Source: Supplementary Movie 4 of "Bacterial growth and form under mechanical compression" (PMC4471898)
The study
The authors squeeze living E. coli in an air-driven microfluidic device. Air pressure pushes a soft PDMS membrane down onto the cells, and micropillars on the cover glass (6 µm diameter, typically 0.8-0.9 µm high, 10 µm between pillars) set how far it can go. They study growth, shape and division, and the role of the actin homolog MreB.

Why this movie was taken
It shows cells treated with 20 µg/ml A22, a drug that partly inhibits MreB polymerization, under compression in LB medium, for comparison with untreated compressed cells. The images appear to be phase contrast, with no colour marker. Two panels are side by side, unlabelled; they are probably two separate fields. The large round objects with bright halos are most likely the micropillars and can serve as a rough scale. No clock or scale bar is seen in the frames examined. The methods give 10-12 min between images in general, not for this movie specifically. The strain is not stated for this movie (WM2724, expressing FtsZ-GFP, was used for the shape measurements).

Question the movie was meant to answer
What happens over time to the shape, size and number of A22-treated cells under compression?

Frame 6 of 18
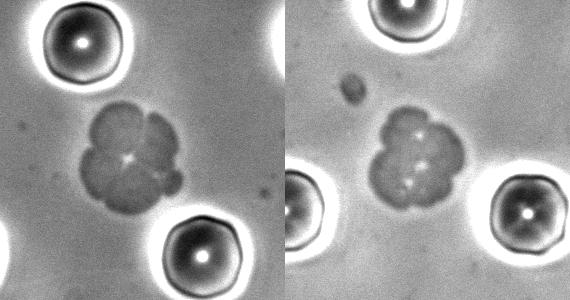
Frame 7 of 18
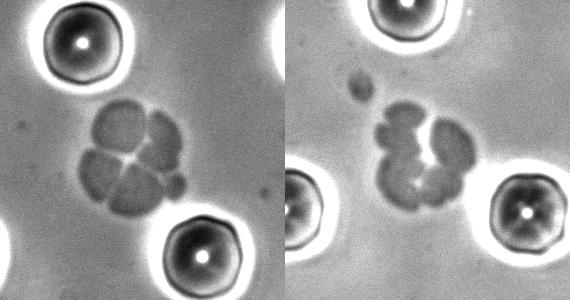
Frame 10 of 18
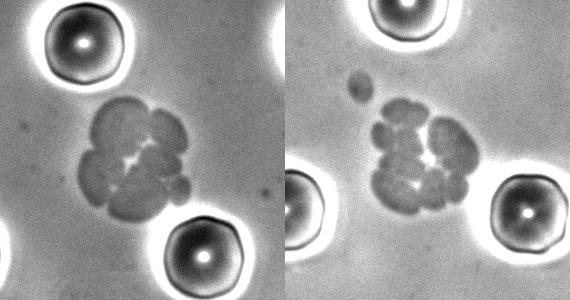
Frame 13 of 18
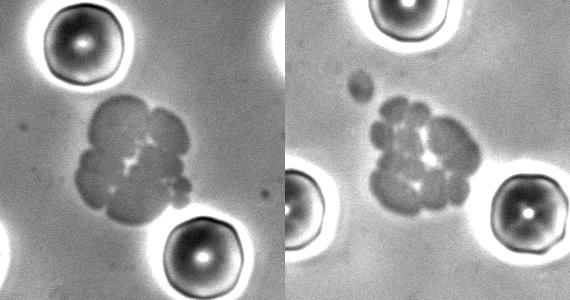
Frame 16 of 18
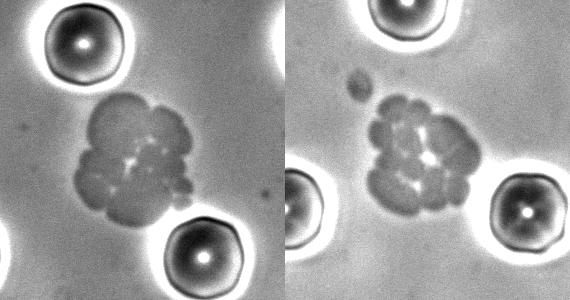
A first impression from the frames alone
Division openings appear as isolated holes inside the flattened cell before the outer furrows reach them. Seen: at frame 6 about three small bright spots lie in an irregular line inside the second cell, and no clear open seam links most of them to the edge. By frame 7 the upper two sites lie within one wide cleft open to the outside, leaving a horseshoe of lobes. The third site remains a gap to frame 18. Inference: in a cell several µm wide but probably under 1 µm tall, a septum could close first between roof and floor. That would perforate the cell, make it briefly ring-shaped, and only later open the hole to the rim. This differs from a furrow moving inward from the rim, and could make unequal pieces depending on which bridge breaks first. The jump between frames 5 and 6 hides how the spots formed, so vacuoles or gaps left at lobe junctions remain possible.

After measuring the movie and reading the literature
Squeezed bacteria show gaps enclosed inside the body
In one of two drug-treated squashed bacteria, three bright gaps were enclosed within the body when first seen and two of them were open to the outside one frame later, but how these gaps first formed falls in an unrecorded interval, so it is unproven that division opens from the inside.

When a bacterium is squashed to several micrometres wide, where do its daughters first come apart? What cannot be answered here comes first: the spots in Movie 4 are already present after a hidden interval, no dye marks membrane or medium, and no movie follows one gap from absent, to enclosed, to open at the rim.

What is seen is solid. In 1 of 2 A22-treated cells, 3 of 3 strong interior spots at frame 6 stand about 10-15 SD above their surroundings with no resolved bright route to the outside; at frame 7, 2 of 3 lie in an open cleft and the third stays enclosed. Pillars show no drift or refocus. In the other A22 cell the central spot is not distinguishable from the meeting point of thin seams.

Two results count against a simple inside-first story. The open cleft of frame 7 later closes at its mouth and ends as two enclosed holes, so an enclosed hole can be a remnant, and a late spot in the left cell appears on an existing seam. The hidden interval, worth about four to six growth steps, is long enough for that to have happened before frame 6.

Movie 3, untreated cells with free GFP, helps but only partly. At 2 of 2 sites chosen by eye in one cell body, the gap brightens while enclosed and with no earlier open cleft there. At the top site GFP is reduced across the body while the phase spot is absent or weak, and the paper's wall staining shows lines spanning compressed cells without matching phase gaps. That favours a cross-wall forming first and splitting at interior points. Yet 0 of 2 of these gaps reach the rim by the last frame, the GFP profile lacks a proper null, and rim notches deepen in the same cells. I put this account at about 50%, a closed-over rim cleft or packing gap at 35%, and the first reader's ring-shaped perforated cell at 10%.

The paper reports septa, discontinuous Z-rings and A22 cells dividing, and shows A22 cells in Fig. 4C, but the parts I read do not discuss these spots. The nearest opened work shows that the E. coli cross-wall leads outer separation in normal-width cells; what is left as new is enclosed gaps in flat cells, counted in one A22 cell and one control body. Männik 2012, perhaps the closest paper, could not be opened.

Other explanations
(1) Remnant of a rim cleft or seam closed behind its tip, or a packing gap where lobes meet: about 35%. FOR: seen directly for 1 cleft in the right A22 cell and 1 late spot in the left cell; hidden interval of about 4-6 steps. AGAINST: in Movie 3, 2 of 2 sites brighten while enclosed with no earlier open cleft there, though frames are sparse and thin seams below resolution are possible.
(2) Perforation of a still-connected cell, making it briefly ring-shaped (first reader's idea): about 10%. FOR: enclosed then open; short roof-to-floor distance. AGAINST: GFP is reduced across the full width before the top Movie 3 spot is strong. Not excluded, since a deep partial wall would also dim wide-field GFP.
(3) Vacuoles or inclusions: about 4%. FOR: would also exclude GFP. AGAINST: 2 of 3 spots become part of an open cleft one frame later.
(4) Focus, drift or display artefact: below 1%. The missing time at frames 5-6 is real but does not create the spots.

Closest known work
Nearest opened: PMC9519445 (passages). E. coli divides by mixed constriction/septation, inner membrane about 138 nm ahead of the outer; impaired septal wall hydrolysis gives septation before separation. Same: cross-wall ahead of outer separation. Left as new: gaps resolved as enclosed spots in the plane of very wide, flat cells.
PMC4471898 (source, opened): same cells; septa and discontinuous Z-rings, no enclosed gaps reported in the parts read.
PMC4999543 (opened, passages): Gram-positive daughters separate from perforations in the peripheral ring that grow and merge. Same: discrete holes that merge. Differs: holes at the rim, other wall type.
PMC4601790 (opened, passages): Min model for flattened E. coli over 5 µm wide; notes they still divide into fairly equal volumes, citing Männik 2012. No opening order.
PMC3345019 (Männik 2012): not in the open collection, NOT read; may hold similar images.
PMC6760813 (abstract only): S. aureus clpX cells begin separating before the septum is complete.

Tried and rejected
First area traces failed once cells met pillar shadows; redone in a check, where the left cell remains threshold-dependent. Contrast filtering for frame-5 precursors: negative in the right cell, inconclusive in the left. Movie 3 frame-7 GFP profile is reported but not relied on, because the cell moved relative to the line. GFP/phase panel offsets varied by up to 2.6 px between frames and were corrected in a check but not in a check. Movie 3 sites were chosen by eye; no systematic census of gaps was made. The text searches cover titles and abstracts of open papers only; PMC3345019 and PMC3345029 were unavailable.

